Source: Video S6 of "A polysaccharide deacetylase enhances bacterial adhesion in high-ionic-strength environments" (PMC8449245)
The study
The authors ask what HfsH, a predicted enzyme that removes acetyl groups from holdfast polysaccharide, does in the marine bacterium Hirschia baltica. Holdfast is an adhesin made at one cell pole; at the opposite pole a stalk grows, from which a new motile swarmer cell buds.

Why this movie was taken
It belongs to a series at 0, 50 and 250 µM CuSO4. Cells lacking hfsH carry hfsH on a plasmid under a copper-inducible promoter; here induction is most likely 50 µM, the intermediate dose, for 2 h. Cells were mixed with AF488-WGA, injected into a microfluidic chamber 10 µm high, left 30 min without flow, then imaged at 1.4 µl/min. Single panel, phase contrast (grey) merged with fluorescence; green is AF488-WGA, a lectin that binds N-acetylglucosamine in holdfast. Images every 20 s; total duration is given inconsistently (30 min or 1 h), and the file has 45 frames. No clock or scale bar.

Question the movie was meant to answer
At this level of HfsH, how do cells and labelled holdfast material on the chamber surface behave over time under flow?

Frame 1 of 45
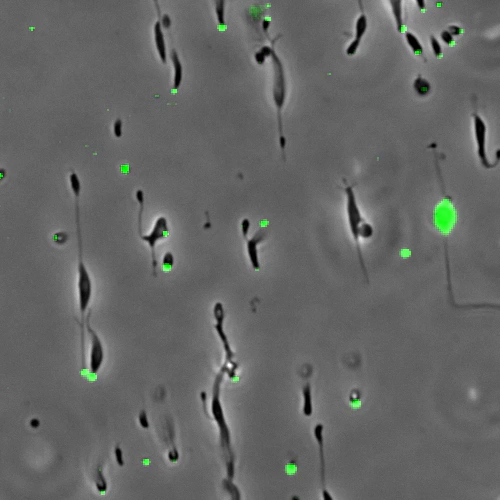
Hirschia baltica divides asymmetrically: one pole carries the holdfast, and a stalk grows from the other and buds a motile swarmer at its tip. Holdfast polysaccharide contains N-acetylglucosamine, which AF488-WGA binds. HfsH is predicted to remove some of its acetyl groups. In related Caulobacter, cells lacking HfsH fail to stay attached under flow and shed faint holdfast fibres (PMC5362036). Here flow tests whether partial HfsH, probably from 50 µM copper, keeps cell, holdfast and surface joined.

The population is already partly attached. Several cells carry a compact WGA spot at one tip, while others have none visible. Long thin stalks, some ending in small dark buds, show that reproduction had been under way. Most long axes are parallel, and many labelled poles face the same way, as expected if holdfasts tether cells that trail downstream, though one frame cannot prove flow direction or anchorage.

Some WGA spots have no cell visible beside them, so they could be shed holdfast, or holdfast left when a cell detached. One spindle-shaped cell with thin extensions at both ends is labelled throughout. Its envelope is probably altered, exposing lectin-binding glycans, but which ones is open: in E. coli, WGA binds an outer-surface target, and cells permeabilised with detergent did not label (PMC11898776), so leakage that bares peptidoglycan is not the obvious reading. A holdfast-like coat is also possible. Branched and swollen cells suggest some growth or envelope stress, cause unknown.

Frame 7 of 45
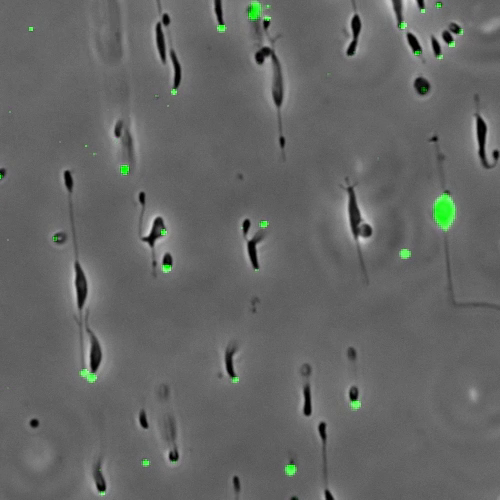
Drag probably steps up abruptly in the last 20 s of this interval, and the attached population yields together. The long, irregular filament, whose upper end had just lifted out of focus, is gone. In the same step several tethered cells swing into line or flatten, so that one cell standing over its WGA spot now lies down with a bud trailing from it. The WGA-bright spindle cell, still until now, is pulled downstream by about 15% of its length. In a companion recording of this dose series, drifting material clears and cells are lost at this same frame, so a change in the flow itself is likelier than separate failures.

A short curved cell remains where the filament had been, its WGA-labelled pole unmoved. The filament was therefore probably entangled with this anchored cell or weakly stuck itself, and its large drag pulled it free. Two small cells without visible WGA also disappear, one before this step, whereas nearly all labelled poles keep their positions over about two minutes. This fits partial HfsH giving enough cohesion and anchoring to resist flow, though it does not prove it.

A blurred, elongated body reaches a WGA spot that has no visible cell. It is probably loosened material being swept past, perhaps the filament itself. At the upper edge a diffuse WGA patch becomes compact and bright in place, probably a labelled cell or clump pressed into focus, since new secretion would hardly appear in one interval.

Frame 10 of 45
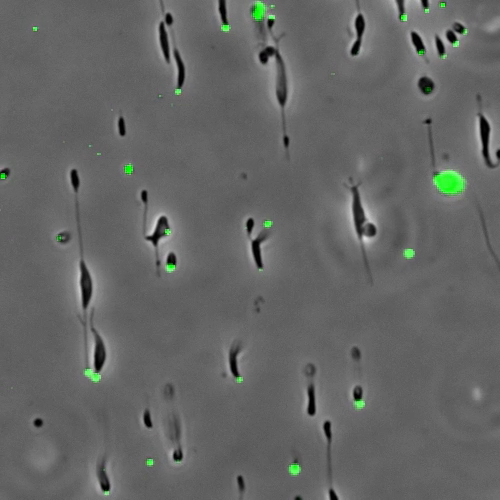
The brightly labelled, spindle-shaped cell loses part of its hold on the chamber, probably because a contact along its stalk gives way. For about 40 s it only creeps, by roughly a tenth of its length, while its stalk stays sharply bent as if caught at the kink. Within the next 20 s the kink becomes a smooth curve, and the body jumps about 0.7 of its length downstream and swings crosswise, keeping its thin extension and terminal bud. It moves the way other cells trail from their labelled poles, supporting that as downstream. The slow creep before the jump suggests that the contact was already yielding under the drag that had risen earlier. The cell has not washed away, so the far end of the stalk may still hold. The body also looks slightly rounder, from lost tension or from tilting.

The blurred body beside the isolated WGA spot disappears within 20 s, leaving the spot and a short, unlabelled cell in place. It was thus a passing or briefly snagged object, while the spot is firmly stuck holdfast or similar material. Other labelled poles hold, so most attachments still withstand flow.

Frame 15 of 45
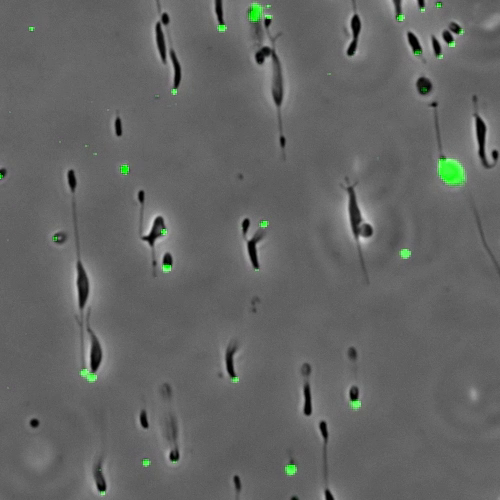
The partly freed, WGA-bright cell keeps yielding to flow, but slowly, and it stays tethered. Over about 100 s its body creeps a third of its length, in the trailing direction and a little sideways, and its terminal bud is carried about half a body length. The rate falls only slightly and the cell is still moving in the last 20 s. The body lay crosswise and now pivots to an oblique position between its two thin extensions. Drag is probably taking up slack until the long far extension, which runs out of view, becomes taut. A stalk peeling gradually off the surface could look similar. The body has not regained its earlier slender outline, so tilt, lost tension or a real change of shape all remain possible. Its leading pole also slides up to and over a small dark particle that keeps its place on the surface, so the particle does not stop it.

The other labelled poles and the isolated WGA spots only share a uniform field drift, with no clear smearing, shedding or growth. At this HfsH level, most of these holdfasts hold together and stay on the surface, even where some carry no visible cell.

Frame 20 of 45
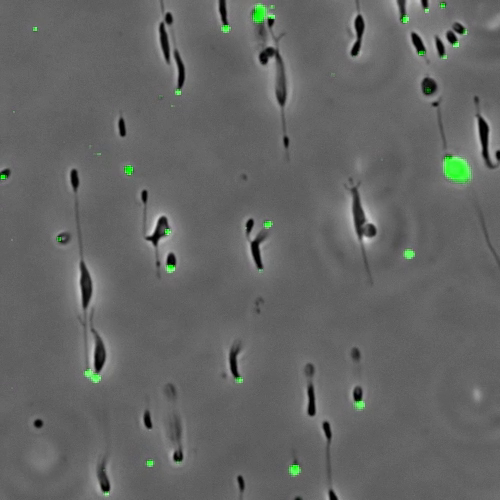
The WGA-bright cell is close to a standstill, and its remaining tether still resists flow. Relative to fixed neighbours, the body moves downstream by only about a tenth of its length in roughly 100 s, far less than in the previous interval, and turns slightly crosswise. Its stem to the terminal bud changes from nearly straight to gently bowed as the bud closes on a rounded, faintly WGA-positive cell just downstream. Probably the bud is meeting that cell while drag still nudges the body forward, so the stem bends. A small swing of the body about its far tether could also explain the bend.

The dark knob that moves with the leading pole is the base of the stem. The small surface particle that the pole had reached is now hidden beneath the body.

No other cell or WGA spot is clearly lost or gained, and the labelled poles share only the field drift. After the early losses, the remaining attachments appear stable at this flow, consistent with adequate cohesion and anchoring, though an HfsH effect needs the other doses for comparison.

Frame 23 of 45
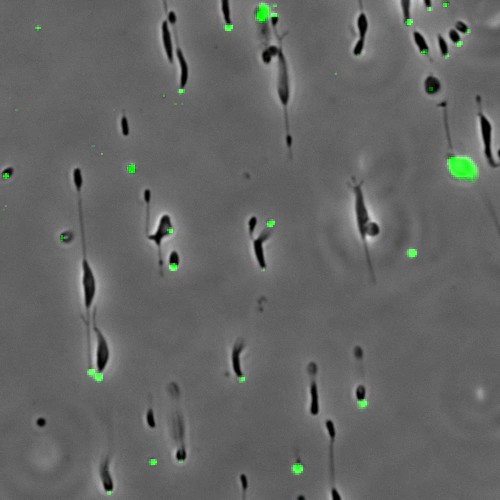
The WGA-bright cell shifts again, this time across the flow. For 40 s it keeps its place among its fixed neighbours; within the next 20 s the body moves sideways by roughly a tenth of its length toward the adjacent curved cell and turns further crosswise. Its bud moves further the same way, away from the rounded cell just downstream, and now projects sideways from the stem. At the same time the far extension looks straighter and fainter, so part of it has probably lifted out of focus.

A small contact along that extension probably gave way, letting the cell swing about a more distant anchor. Alternatively, the bud slipped past the rounded cell, releasing the bent stem. Since the body gains almost no ground downstream, the tether still bears the drag.

The other labelled poles and isolated WGA spots hold without visible smearing or loss, so these holdfasts remain cohesive and attached while this unusual cell, held by its extension, keeps readjusting.

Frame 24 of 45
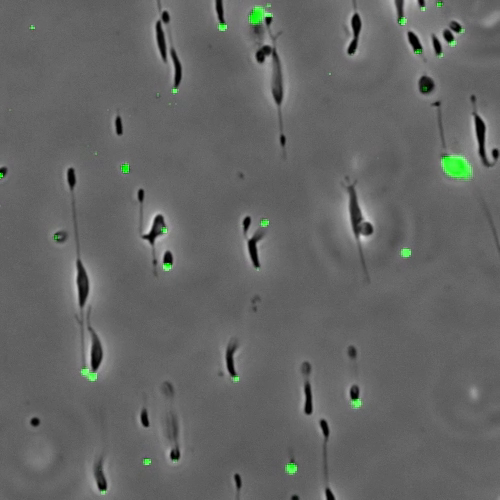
The attached population holds still over these 20 s. The WGA-bright cell has settled after its sideways swing: its body, bowed stem and bud keep their places relative to the curved cell, the rounded cell and the nearest isolated WGA spot, and everything shares the same field drift. The earlier swing was therefore a brief slip to a new balance between drag and tether, not the start of detachment. More of its far extension is now in view, faint near the body and darker farther out, as expected if the near part is lifted and the cell is held from a more distant contact, though the anchor itself remains unseen.

Elsewhere, the long budding cell also keeps its position, with its thin upstream extension ending at a WGA spot beside a neighbour's labelled pole. It could be held by its own holdfast or stuck to the neighbour's. No holdfast visibly stretches, smears or sheds, consistent with continued cohesion and anchoring under flow.

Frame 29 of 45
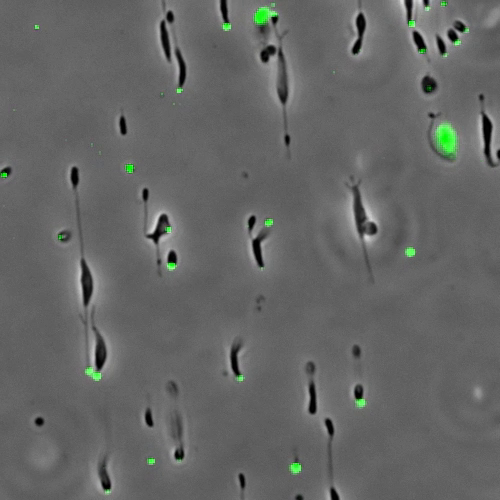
The WGA-bright cell loses its far-side restraint, and its body swings downstream while the bud end lags behind. Within the first 20 s the far extension can no longer be traced. The body turns fully crosswise and a short stub projects from its downstream side, perhaps that extension broken or folded back, though it may have lifted out of focus.

The cell then holds for about a minute, so some contact still resists drag. In the last 20 s it yields: the body moves most of its length downstream and realigns with the flow, while the bud barely shifts relative to the rounded cell and the stem curls into a hook around the body. The bud or nearby stem is therefore probably stuck, and the softer focus suggests the body has lifted. My view that the earlier slip was not the start of detachment now looks wrong.

The other labelled poles and isolated WGA spots stay in place, so their holdfasts still resist this flow.

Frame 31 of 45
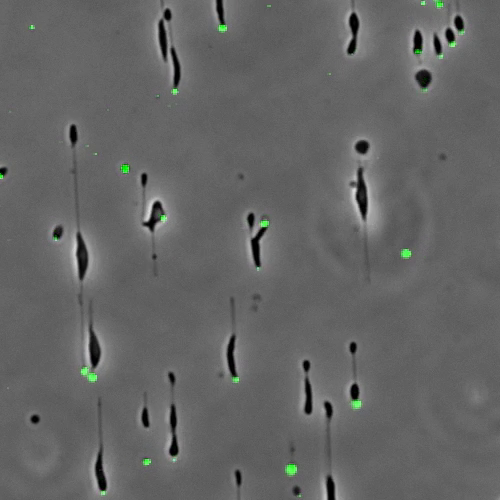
A sudden rise in drag probably strips weakly held cells and pulls the survivors taut. Nothing changes for 20 s; then, within one interval, the WGA-bright cell disappears with its bud and stem, as do the curved cell beside it, the large labelled clump with the long cell next to it, and several smaller cells. Scattered cells respond together, and in a companion recording, probably the 0 µM dose, cells and labelled material are also swept off at this same frame. A stronger flow acting on both recordings is therefore likelier than a local bubble or coincident biological release, though a gap in recording could add to the jump.

Some losses include polar WGA: the small cell beside the star-shaped cell leaves no spot, so failure there was probably at the holdfast–surface contact. The star-shaped cell itself slides downstream together with its labelled site, while a thin, WGA-negative extension still trails back upstream, so that labelled site was not its firm anchor. Most other survivors keep their labelled poles in place while bodies, stalks and buds straighten downstream. The long budding cell's body moves about half its length away from its fixed WGA spot, supporting anchorage there. Blurred cells sharpen, probably as drag lays them flat.

Isolated WGA spots mostly stay. My earlier view that remaining attachments were stable was too broad: this HfsH level gives many, but not all, cells lasting anchorage.

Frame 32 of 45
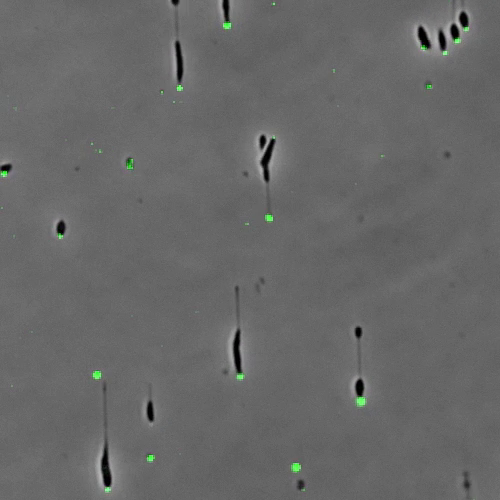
A second wave of detachment removes roughly half the remaining cells within 20 s, from about 24 to 13, and shows that attachments fail at different places. The companion recording loses most of its cells in this same interval, so high drag on the whole flow line is the likely cause. The long budding cell leaves with its WGA spot, so its holdfast probably peeled from the surface. Its neighbour vanishes but leaves its spot, as does the round cell below the upper cluster: there the cell–holdfast joint probably failed while the holdfast stayed bound.

The branched cell turns end over end. Its long arm, whose faintly WGA-labelled tip pointed upstream like the anchored poles of other cells, now trails downstream, so that pole has let go. The cell hangs instead by its short arm from a thin, mostly WGA-negative strand that ends at a WGA spot still fixed where that arm's tip had been. The strand is probably a stalk-like extension rather than stretched holdfast, and the spot could be the arm's own adhesin or a deposit it had stuck to.

One isolated WGA spot disappears, so my description of such spots as firmly stuck was too general. Another, with no cell visible beside it before, lengthens downstream around a dark body and loses about 40% of its signal: a small cell or remnant probably sits in it and is being dragged out. Several cells with WGA-labelled poles still hold, so anchorage at this HfsH level is uneven.

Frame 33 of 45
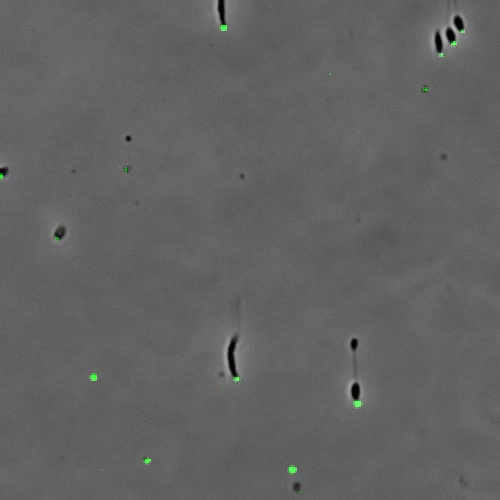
A third round of detachment within 20 s strips more cells, leaving eight, again mostly with their holdfast. The long stalked cell in the upper group, the one in the lower group and one of the four clustered cells vanish with their polar WGA. The branched cell goes too, along with its strand and the spot that had held it, so these probably failed at the holdfast–surface contact. A small stalked cell with almost no polar WGA is also lost. The WGA deposit upstream of it stays, but lay well clear of the cell with no visible link, so it need not have been that cell's holdfast.

Meanwhile, the survivors look less stretched. A stalked cell curves and its stalk blurs, another's bud sits closer to its fixed labelled pole, and a small cell tilts and pales. Drag has probably eased at this moment, letting bodies lift from the surface. Flow is therefore uneven.

The dark body that had been dragged out of a WGA deposit now lies well downstream of it, and the deposit keeps only about an eighth of the signal it had 40 s earlier, a far larger fall than in other fixed spots. Most of its labelled material was therefore carried off, and the body probably still hangs from the rest. Many tiny WGA specks also disappear, though the general dimming of spots in this frame means that focus or signal threshold could explain that. The other larger cell-free WGA spots stay fixed.

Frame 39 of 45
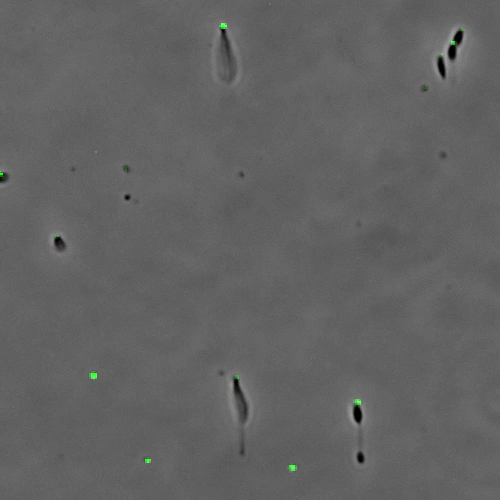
The flow reverses, and the remaining cells show that only their holdfast poles are anchored. Within the first 20 s the larger bodies blur and foreshorten over their WGA spots, as if standing up while drag passes through zero, and the small clustered cells are already mostly over. By 40 s all eight have swung about 180° and trail the opposite way, then barely move for 80 s. In the companion recording the surviving labelled cells stand up and begin to turn at the same frames, so the reversal probably reached both through the pump or tubing, and the slackening seen just before was likely its onset.

The labelled poles stay put and no holdfast visibly stretches or sheds, so each attachment works as a compact pivot that survives a reversed load. The curved cell and the large cell above it look paler away from the pole, probably tilted out of focus rather than lysed.

The small dark body also swings, to a similar distance on the other side of its faded WGA deposit, so it is tethered by an almost invisible thread, perhaps a stalk remnant or holdfast strand. The survivors are therefore strongly anchored, though earlier losses already removed the weaker cells.

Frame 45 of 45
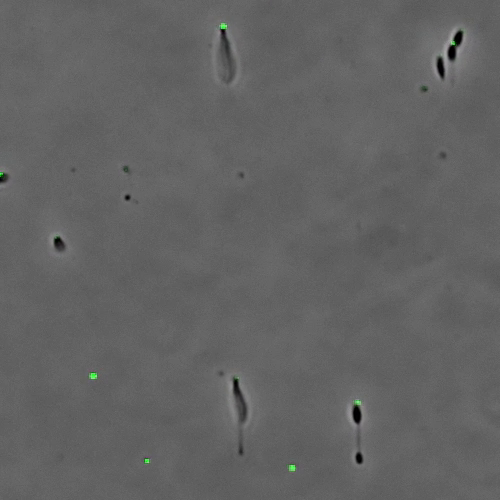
The surviving attachments hold through the final two minutes. All eight cells keep their places and still trail in the reversed direction, and the small dark body stays beside its WGA deposit. Drag probably continues, since slack cells would be expected to wander or tilt as they did during the reversal, but bodies resting on the surface could look similar. The budding cell's stalk turns very slightly further into line, at most a minor settling.

The larger cell-free WGA spots also remain, with no visible stretching or shedding. A few faint polar signals, including one in the clustered group, dim or disappear although their cells stay put, so bleaching, focus or signal threshold is likelier than holdfast loss.

Overall, HfsH at this dose, probably intermediate, gives mixed anchorage: many cells were lost, some leaving holdfast behind, while a minority withstood uneven and reversed flow. Whether HfsH level causes that variation requires the other copper doses.

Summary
*Hirschia baltica* cells here were held mainly by compact WGA-labelled holdfast at one pole, while bodies, stalks and buds trailed in the flow. From 0 to 9:20, counting 20 s per frame, most labelled poles stayed put. Drag probably stepped up between 1:40 and 2:00: an irregular filament left, many cells swung into line, and one wholly WGA-positive cell made the first of several slips, the largest early one at 3:00.

Between about 9:40 and 10:40, scattered cells detached in three bursts, leaving about 24, then 13, then 8, while many survivors straightened. Some took their polar WGA with them, probably failing at the holdfast–surface contact. Others left it behind, so the break was probably at the cell–holdfast joint or within the holdfast.

Between 10:40 and 11:20 the flow apparently reversed, and the eight survivors swung about 180° around their fixed labelled poles. They held to the end, 14:40, as did several cell-free WGA spots. A companion recording shows the early step, the three bursts and the reversal at the same frames, so these were probably changes in the flow, not biological timing. Counting frames gives less than either stated duration, so frames may be missing and these times are minimums.

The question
Partly answered. At this HfsH dose, probably intermediate, attachment is mixed. Most labelled poles held through frame 29, but only eight cells remained after the bursts in frames 31–33, and those survived reversal (frames 33–39) through frame 45. Lost cells sometimes left WGA-labelled material behind, most clearly the long budding cell's neighbour in frame 32, whose spot is still present in frame 45. Most larger deposits stayed put, though some disappeared. Holdfast at cell poles was not seen to stretch or smear; one deposit lengthened in frame 32 and then lost most of its signal.

The companion movies suggest a trend. In the one that is probably 0 µM, about 200 to 300 WGA patches and specks litter the surface, against about 30 labelled objects here, and two cells remain at the end after flow changes at the same frames. In the *hfsH* deletion, WGA material forms elongated trails, which are absent here. In the probable 250 µM movie, labelled rosettes stay put as their cells swing, but it is short and its flow history differs. Cell numbers and flow were not matched and HfsH was not measured, so this movie alone cannot show that HfsH caused the variation.

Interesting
1. One spindle-shaped cell was WGA-positive throughout. An altered envelope may expose other lectin-binding glycans, or holdfast-like material may coat it. My confidence is low about which: in *E. coli* WGA binds an outer-surface target, and detergent-permeabilised cells do not label (PMC11898776), which argues against simply baring peptidoglycan. Propidium iodide, a holdfast-null strain and a lysozyme-treated control would test this.

2. A small dark body was dragged out of a WGA deposit in frames 32–33 as the deposit lost nearly nine-tenths of its signal, then swung to the other side during reversal at a similar distance. An almost invisible thread, perhaps a stalk remnant or holdfast strand, probably tethers it. I am fairly sure of the tether but not its composition. Membrane dye with WGA, followed by electron microscopy, could identify it.

3. Small WGA spots could hold cells: three of the four clustered cells with small spots survived, while the long budding cell with a larger spot was lost. In a *Caulobacter* holdfast mutant, larger holdfasts were more likely to stay on the surface (PMC5362036), so local chemistry, contact area or drag may matter here besides holdfast amount. My confidence is low because cell drag differs and WGA signal depends on binding-site access. Tracking spot intensity, cell size and a fluorescent HfsH fusion during a controlled flow ramp would test this.

